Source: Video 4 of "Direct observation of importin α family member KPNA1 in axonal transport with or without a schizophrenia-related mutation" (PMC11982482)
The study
The authors culture dorsal root ganglion (DRG) neurons from postnatal mice and ask how two nuclear import factors, KPNA1 (an importin α) and IPOB1 (importin β1), behave inside axons, using live imaging, photobleaching and kymographs.

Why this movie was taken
It is part of the basic description of the two proteins in axons of untreated, uninjured neurons. Two separate recordings are stacked, each showing a stretch of axon in greyscale. Top: neuron transfected with mCherry-KPNA1. Bottom: neuron transfected with mCherry-IPOB1. Brightness reports the mCherry fusion protein. Confocal imaging, 60× objective, 37 °C, 2–4 days in culture; the methods give three frames per second. Printed clocks are min:sec, from 00:00 to 01:25. Scale bars 10 µm. Which end of each axon faces the cell body is not stated. The top panel is black in the last frame, probably because that recording is shorter (not stated).

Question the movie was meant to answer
How are mCherry-KPNA1 and mCherry-IPOB1 distributed along the axon, and what, if anything, does the signal do over time?

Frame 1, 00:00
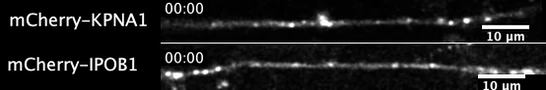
These sensory axons carry nuclear import factors far from any nucleus. In the cell body, importin α (KPNA1) binds a cargo's nuclear localisation signal and importin β1 (IPOB1) takes the pair through the nuclear pore. Other work on injured nerve found that importins in the axon help link signalling proteins to dynein for the long trip back to the soma. An uninjured axon shows what the two proteins do at rest: diffuse in the axoplasm, sit on fixed structures, or ride motors along microtubules.

At the start, both fusion proteins already occupy the whole stretch of roughly 80 µm, in two forms. A weaker continuous signal fills the shaft, probably soluble or finely dispersed protein, and brighter puncta are strung unevenly along it. KPNA1 forms one large accumulation that bulges from the mid-axon, with smaller puncta on either side. IPOB1 has scattered puncta in its middle stretch and a row of bright beads near one end. The puncta could be protein complexes, protein bound to organelles, varicosities that simply hold more axoplasm, or aggregates from overexpression. One frame cannot separate these, or tell moving from anchored puncta. If motors carry them, individual puncta should shift over seconds along the shaft, while varicosities should stay put.

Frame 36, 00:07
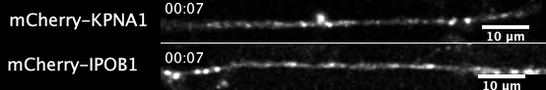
Part of the KPNA1 pool is mobile, and it already moves both ways. The bright punctum beside the large mid-axon accumulation travels about 2.4 µm toward it, covering most of that distance in the first 3 s (roughly 0.5 µm/s), then slowing as it comes alongside a smaller punctum that barely moves, so drift of the whole axon cannot explain the movement. A fainter punctum on the same side runs the opposite way, about 3 µm away from the accumulation after 00:04 (close to 1 µm/s). Directed runs that slow suggest microtubule motors working intermittently, though seven seconds do not rule out confined diffusion, and with the soma's direction unknown they cannot be assigned to dynein or kinesin.

The large KPNA1 accumulation stays put but reshapes: a rounded body bulging from the shaft separates from a smaller spot at its base, and dim material moves out about 4 µm on its other side. Farther along, one punctum closes on its neighbour until the two are hard to resolve, another wobbles without net progress, and one beyond this cluster shifts about 2 µm farther out.

IPOB1's main puncta and bead row largely hold position, fitting anchored complexes or varicosities. Fainter spots between them flicker too briefly to track.

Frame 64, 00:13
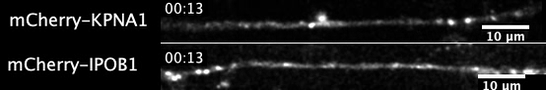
KPNA1 puncta now move in both directions past each other. The smaller spot at the base of the large accumulation slips beneath it and emerges on the other side, covering about 3 µm in 3 s, near 1 µm/s. It was therefore probably a separate particle, not material shifting inside a varicosity. From that other side the bright punctum advances about 2 µm toward it, and by 00:11 the two can no longer be resolved; the combined spot then stays put. On the accumulation's far-cluster side, dim material reaches its farthest point near 00:08, then returns about 4–5 µm by 00:12, probably one particle reversing. Beyond the farther cluster a punctum darts about 4 µm outward between 00:07 and 00:09, close to 2 µm/s.

Runs this fast and straight fit motor transport. Because axonal microtubules are known to point plus-end out, opposite runs would need both kinesin and dynein. The halt may reflect docking, opposing motors or a local obstacle; overlap does not prove fusion.

IPOB1 starts moving too. Two mid-shaft puncta each shift about 2 µm toward the bead row at 0.3–0.4 µm/s, one of them splitting off a punctum that stays behind, while the row and the other bright puncta hold position.

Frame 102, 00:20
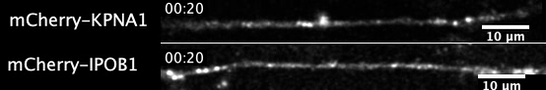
IPOB1's mobile fraction now makes a clear run. One mid-shaft punctum, already creeping toward the bead row, travels another 3 µm, fastest between 00:14 and 00:17 (roughly 0.8 µm/s), then slows and dims. A second punctum, near the opposite end of the stretch, moves about 2 µm the same way. The bead row and other bright puncta stay put, so the axon has not simply drifted. Steady one-way runs suggest motor transport with part of the pool anchored, as for KPNA1. These are separate neurons, so the movie cannot show whether the two importins travel together.

The combined KPNA1 spot leaves its halt, backing about 1.4 µm away from the large accumulation, mostly between 00:16 and 00:18. It stretches and by 00:20 resolves into two spots a little over 1 µm apart. Its partners probably only overlapped earlier, although one spot could be new material leaving the accumulation. The reversal fits opposing motors or a loose tether; the accumulation remains anchored.

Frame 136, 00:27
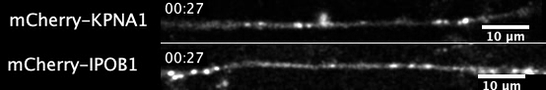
KPNA1 puncta on both sides of the accumulation now make directed runs, while those beside it shuffle. On the far-cluster side, one dim punctum covers almost 3 µm toward the accumulation between 00:20 and 00:22 (over 1 µm/s) before slowing. A second leaves a long rest at 00:25 in the same direction, and another beyond the cluster moves about 4 µm that way. On the near side, a punctum heads toward the accumulation from the opposite direction, about 2 µm by 00:27. Traffic along this axon is thus bidirectional. Beside the accumulation, the two spots that had just resolved overlap again by 00:22, creep about 0.5 µm away until 00:26, and are about 2 µm apart by 00:27. Repeated overlap and separation argues against stable fusion. In the farther cluster, a punctum closes on its neighbour until the two overlap. The accumulation reshapes but stays anchored.

IPOB1's bead row is not wholly fixed: one bead creeps about 1 µm, roughly doubling its gap from the next, so it is more likely a discrete particle than a fixed varicosity, though at about 0.2 µm/s it is too slow to assign to a motor. Two mid-shaft puncta continue 1–2 µm toward the row while their neighbours stay.

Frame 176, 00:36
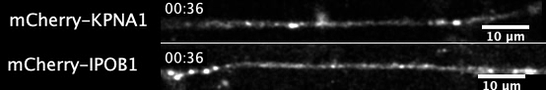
KPNA1 carriers meet head-on. Beside the large accumulation, the leading punctum runs about 3 µm away from it, fastest at 00:29–00:31 (0.8–0.9 µm/s). From farther out on the same side, another punctum comes in about 5 µm, fastest after 00:30 (above 1 µm/s). They meet near 00:33, and the combined spot moves back about 2 µm toward the accumulation by 00:36; nothing continues outward. The outbound particle may have reversed by itself, been taken along by the incoming carrier, or stopped while hidden in its signal. A dimmer spot follows outward more slowly and joins, making one unresolved, brighter spot.

From the accumulation's other side, one punctum runs over 4 µm toward it from 00:33 to 00:36. In the farther cluster, the brightest punctum advances about 2 µm the same way, then stalls by 00:33; its neighbour barely moves, arguing against axon drift. The accumulation stays anchored but loses its compact core, through defocus or material dispersing; nearby puncta stay bright, so bleaching alone is unlikely.

IPOB1 reverses as well: a mid-shaft punctum moves about 1.5 µm toward the bead row until 00:31, turns and comes back over 1 µm by 00:36. Another advances about 2 µm toward the row. The row keeps its order, its creeping bead slowing.

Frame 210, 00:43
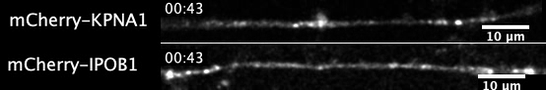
The combined KPNA1 spot beside the accumulation breaks up again. It sits nearly still until about 00:39, stretches toward the accumulation, and by 00:41 resolves into two puncta over 1.5 µm apart. The leading one advances to about 3.5 µm ahead by 00:43 (close to 1 µm/s) while the bright trailing one barely moves. Unequal departure again argues against stable fusion and fits carriers engaging motors independently. On the other side a rested punctum resumes, running about 4 µm toward the accumulation from 00:36 to 00:40 before stopping, so runs converge on the accumulation from both sides. The accumulation regains a bright core at its base, through refocusing, reshaping or arriving material. The farther cluster's brightest punctum remains stalled.

IPOB1 now travels both ways. A mid-shaft punctum that had been still for over half a minute sets off near 00:36 and covers about 2.5 µm toward the bead row (about 0.4 µm/s), and one ahead of it moves the same way from 00:41. Meanwhile a punctum that had edged out of the row moves about 1.5 µm away from it, and the one that reversed near 00:31 continues away. Two beads at the row's far end briefly overlap near 00:38 and are resolved again by 00:40, while the others nearly hold position.

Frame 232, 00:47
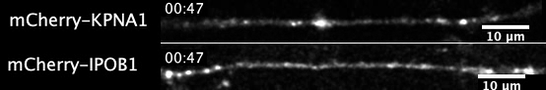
A KPNA1 particle starts a long, fast run. From about 00:43 a dim punctum leaves the farther cluster, passes a stationary neighbour and heads toward the accumulation at about 1.6 µm/s, covering some 6–7 µm by 00:47. A speed and straightness like this fit a microtubule motor and would not be expected of diffusion.

The leading punctum on the near side joins the anchored accumulation: it covers about the last micrometre or so in short steps and can no longer be resolved by 00:46. The accumulation is now bright and compact along the shaft. This supports the idea that arriving puncta help restore its core, although refocusing probably contributes and overlap does not prove docking or fusion. The trailing bright punctum and a dim companion stay behind. In the farther cluster, the long-stalled brightest punctum moves about 1 µm away from the accumulation at roughly 0.25 µm/s, which could be interrupted motor stepping or a loose tether.

IPOB1's bead row stays in place. In the mid-shaft, one punctum nears the row by about 1 µm while another comes out from it by a similar distance, the two approaching each other. The brightest recent runner pauses, so IPOB1 transport is bidirectional and interrupted.

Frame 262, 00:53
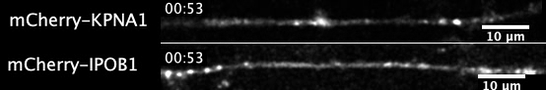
KPNA1's long-distance runner finishes its journey: the dim punctum that left the farther cluster covers another 7 µm or so and reaches a resting punctum by about 00:52, having travelled about 15 µm in 9 s. Other KPNA1 carriers step and turn. The farther cluster's brightest punctum lingers until about 00:49, then moves roughly 1.5 µm back toward the anchored accumulation by 00:53, averaging 0.3–0.4 µm/s, while its neighbour stays nearly fixed. Repeated reversals fit a carrier pulled by opposing motors with frequent pauses, though movement on a loose tether remains possible. The accumulation keeps its bright core to about 00:52, then begins to spread sideways; shape change, refocusing or local redistribution could explain this.

IPOB1 carriers diverge and cross. A mid-shaft punctum covers nearly 2 µm toward the bead row (about 0.3 µm/s), while near the opposite end one moves about 3.5 µm away from the row and another leaves a stationary punctum in that same direction. Nearer the row, the inbound and outbound puncta come together at about 00:50 and overlap, so their identities are uncertain afterwards. The bead row holds position.

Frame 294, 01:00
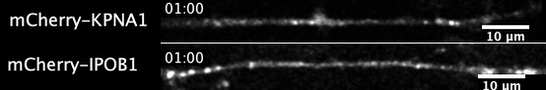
IPOB1 shows its busiest two-way traffic so far. A bright mid-shaft punctum that had held position for most of the recording sheds a mobile part, which moves over 3 µm toward the bead row, fastest after 00:56 (about 0.5 µm/s), leaving dimmer signal at the old site. Opposite to it, one punctum moves over 3 µm away from the row before halting, and the punctum nearest the row moves about 1.3 µm away from it after 00:56. Another, which had been running toward the row, stops at 00:56. Starts and stops are thus set particle by particle, as expected if each has its own motors or anchors. Within the row, one bead closes on its neighbour while the others nearly hold position.

KPNA1 moves mostly in short, reversing steps. The punctum left behind beside the anchored accumulation edges about half a micrometre toward it by 00:55, backs away about 1.2 µm by 00:59, then starts to return; opposing motors or a loose tether would both produce this. By 01:00 a compact punctum stands out at the accumulation's near edge, perhaps the one that arrived at 00:46, overlapping without merging. In the farther cluster, the brightest punctum creeps nearly 1 µm toward the accumulation, then dims and elongates. Beyond the cluster a dim punctum runs about 3 µm outward near 00:55.

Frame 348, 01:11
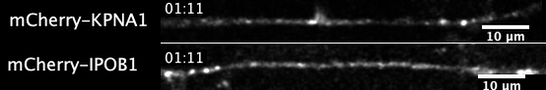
IPOB1 keeps a sustained run going. The mobile part that left a bright mid-shaft punctum travels about 4 µm farther toward the bead row at about 0.4 µm/s, passing fainter stationary spots. From about 01:06 a second punctum, near the opposite end of the stretch, moves about 2 µm the same way, while two other recent movers rest until about 01:10. In the row, one bead moves about 1.5–2 µm back toward the end bead between 01:03 and 01:09, stopping just short of it, while the others hold position. That supports a discrete, intermittently mobile particle among anchored ones.

KPNA1 is quieter. In the farther cluster, the brightest signal shifts a little over 1 µm away from the accumulation by about 01:02, reaching its dim companion's position. Either the punctum hopped or two overlapping particles separated and exchanged brightness. The single spot then creeps less than 1 µm by 01:11, as if paused or tethered. The punctum left beside the accumulation returns in stages: about 1.5 µm toward it by 01:02, then more slowly, while a dimmer one moves off about 3 µm the other way. By 01:11 a bright, elongated spot adjoins the accumulation's base. This is probably a second arrival, although contact does not prove docking. The accumulation itself stays anchored.

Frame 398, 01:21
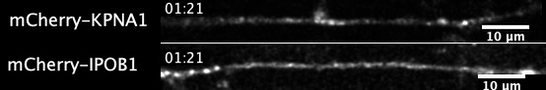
KPNA1 probably passes the anchored accumulation instead of docking there. The elongated spot touching its base splits by 01:12: one punctum stays back, while bright material advances beneath the accumulation in steady steps, about 2.5 µm from 01:10 to 01:13 (roughly 0.9 µm/s). It hesitates, and by 01:17 a bright punctum stands on the opposite side, where it jitters within about half a micrometre. That continuous progress at motor speed favours a passage, as in the opposite crossing at about 00:10, although a dimmer spot already lay beyond and overlap could still hide an exchange. The punctum left behind pauses until 01:14, then returns over 1 µm to the base, so neighbouring carriers act independently. Beyond the farther cluster, another punctum runs about 5 µm toward the accumulation between 01:13 and 01:17 (over 1 µm/s), while the cluster's brightest punctum remains stalled.

Three IPOB1 puncta move toward the bead row: one that had rested for about 14 s covers about 2 µm, the long runner adds about 3 µm, and one near the opposite end adds over 2 µm before halting. Speeds are 0.2–0.4 µm/s. The two far-end beads are slightly farther apart, at over 2 µm, while the others hold position.

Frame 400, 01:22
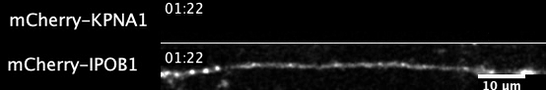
KPNA1's biology did not change here: its recording has simply ended. The whole axon and its scale bar vanish together within one second, while the shaft, anchored accumulation and puncta were still bright at 01:21, so this is neither bleaching nor clearance of the protein. Up to its last view, KPNA1 was a continuous shaft pool with anchored and intermittently moving puncta. Whether the punctum beyond the accumulation would have travelled on, reversed or stayed there remains open.

IPOB1's bead row holds its spacing over this second, consistent with particles that are anchored or paused between the small shifts seen earlier. The mid-shaft puncta change in relative brightness along a still-continuous shaft signal, but one second is too short to tell movement from flicker or small focus changes, so I read no run. The persistent shaft signal shows that IPOB1, too, keeps a dispersed pool alongside its puncta.

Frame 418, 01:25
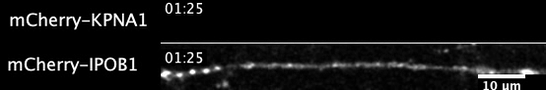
IPOB1 ends the recording nearly at rest. Its bead row keeps its order and near-constant spacing, and the mid-shaft puncta that had been running toward it now shift by less than a few tenths of a micrometre in three seconds. Other mid-shaft puncta brighten and dim in place, probably through small focus shifts or exchange with the dispersed pool. The quiet fits intermittent transport, because a particle that runs and then pauses will often show no movement in so short a window. KPNA1 is no longer recorded.

Across the movie, both importins therefore share a pattern in uninjured axons: a continuous shaft pool, anchored or paused puncta, and puncta that run, stop and reverse, in both directions. KPNA1's runs are often near or above 1 µm/s, up to about 15 µm long; IPOB1's are mostly slower (0.2–0.4 µm/s), with net displacements of up to about 12 µm, most often toward its bead row. In the middle of the axon, puncta have largely changed places since the start, whereas the bead row has kept its order. Some runs reach motor speeds, but the motors, the cargo and the direction of the soma remain unidentified here, and overexpression could contribute to the puncta.

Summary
Importins α and β1 carry cargo into the nucleus, yet both fusion proteins occupy these uninjured sensory axons far from any visible nucleus. Each forms a continuous, probably soluble or finely dispersed shaft pool with brighter puncta along it (00:00). Some puncta stay anchored throughout, but many run, pause for seconds to half a minute, and sometimes reverse.

KPNA1 puncta run both ways at about 1 µm/s or more (00:04–00:12). One covers about 15 µm in 9 s from the farther cluster toward the large mid-axon accumulation (00:43–00:52). Others meet head-on and later separate (00:33–00:41) or slip past the accumulation (00:08–00:10, 01:10–01:17), which changes shape but keeps its place until the KPNA1 recording ends after 01:21.

IPOB1 puncta move more slowly, mostly 0.2–0.4 µm/s, but persistently. Three mid-shaft puncta end 8–12 µm nearer the bead row (from 00:07, 00:36 and 00:55), while others move 6–7 µm away from it (00:10–01:02, 00:51–01:02). The bead row mostly holds its place, and steady neighbours rule out axon drift. Directed runs fit microtubule motors, with pauses, opposing motors or tethering limiting net travel.

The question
Both proteins are distributed along the whole imaged axon as a continuous signal with unevenly spaced puncta (00:00, still true for IPOB1 at 01:25). Over time, anchored puncta coexist with puncta moving intermittently in both directions, for KPNA1 (00:04–00:12, 00:27–00:52, 01:10–01:17) and for IPOB1 (00:07–00:20, 00:36–01:20). IPOB1's longest runs lead toward its bead row. In the study's comparison recordings (Video S5), an axon filled with unfused mCherry shows a smooth signal without such moving puncta, so mCherry alone does not explain them. In an axon treated with the dynein inhibitor Ciliobrevin D, KPNA1 puncta stay in place, so their movement probably depends on dynein. That drug is known to impair axonal transport in both directions, possibly with off-target effects (PMC4491617), so it does not assign individual runs.

The movie answers distribution clearly and dynamics partly. Without a known soma direction, retrograde and anterograde cannot be assigned. Identities blur when puncta overlap, and one overexpressing axon per protein cannot give mobile fractions, establish that the proteins differ, or show co-transport.

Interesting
1. KPNA1 puncta meet, overlap and later separate (00:11–00:20, 00:33–00:41), and some probably pass the accumulation (00:08–00:10, 01:10–01:17). They may be independent carriers sharing crowded tracks. In another recording (Video S9), three bright EGFP-KPNA1 spots coincide with LysoTracker-positive organelles, one moving with its partner, so late endosomes or lysosomes are candidate carriers. Moderately sure of independence; less sure of the carrier, since dye bleed-through is not excluded. Test with sparse photoactivation and single-label controls for the lysosome marker.

2. The KPNA1 accumulation alternates between a compact core (00:47) and a sideways bulge (00:00, 01:11) without moving. It may be a varicosity, nascent branch or organelle cluster where carriers pause. Low confidence; focus changes contribute. Test with z-stacks, a membrane marker, a soluble fluorophore and photobleaching of the accumulation.

3. IPOB1's beads sit roughly 2–4 µm apart and mostly keep their order (00:00 to 01:25), though single beads shift (00:20–00:40, 00:53–01:09), while mid-shaft puncta rearrange almost completely. The beads may be particles held at docking sites, such as organelles or local translation sites, that receive and release mobile ones. Fairly sure of the contrast, unsure of the cause. Test with organelle, ribosome and *Ipob1* (*Kpnb1*) mRNA labels, and with endogenously tagged protein to exclude overexpression aggregates.

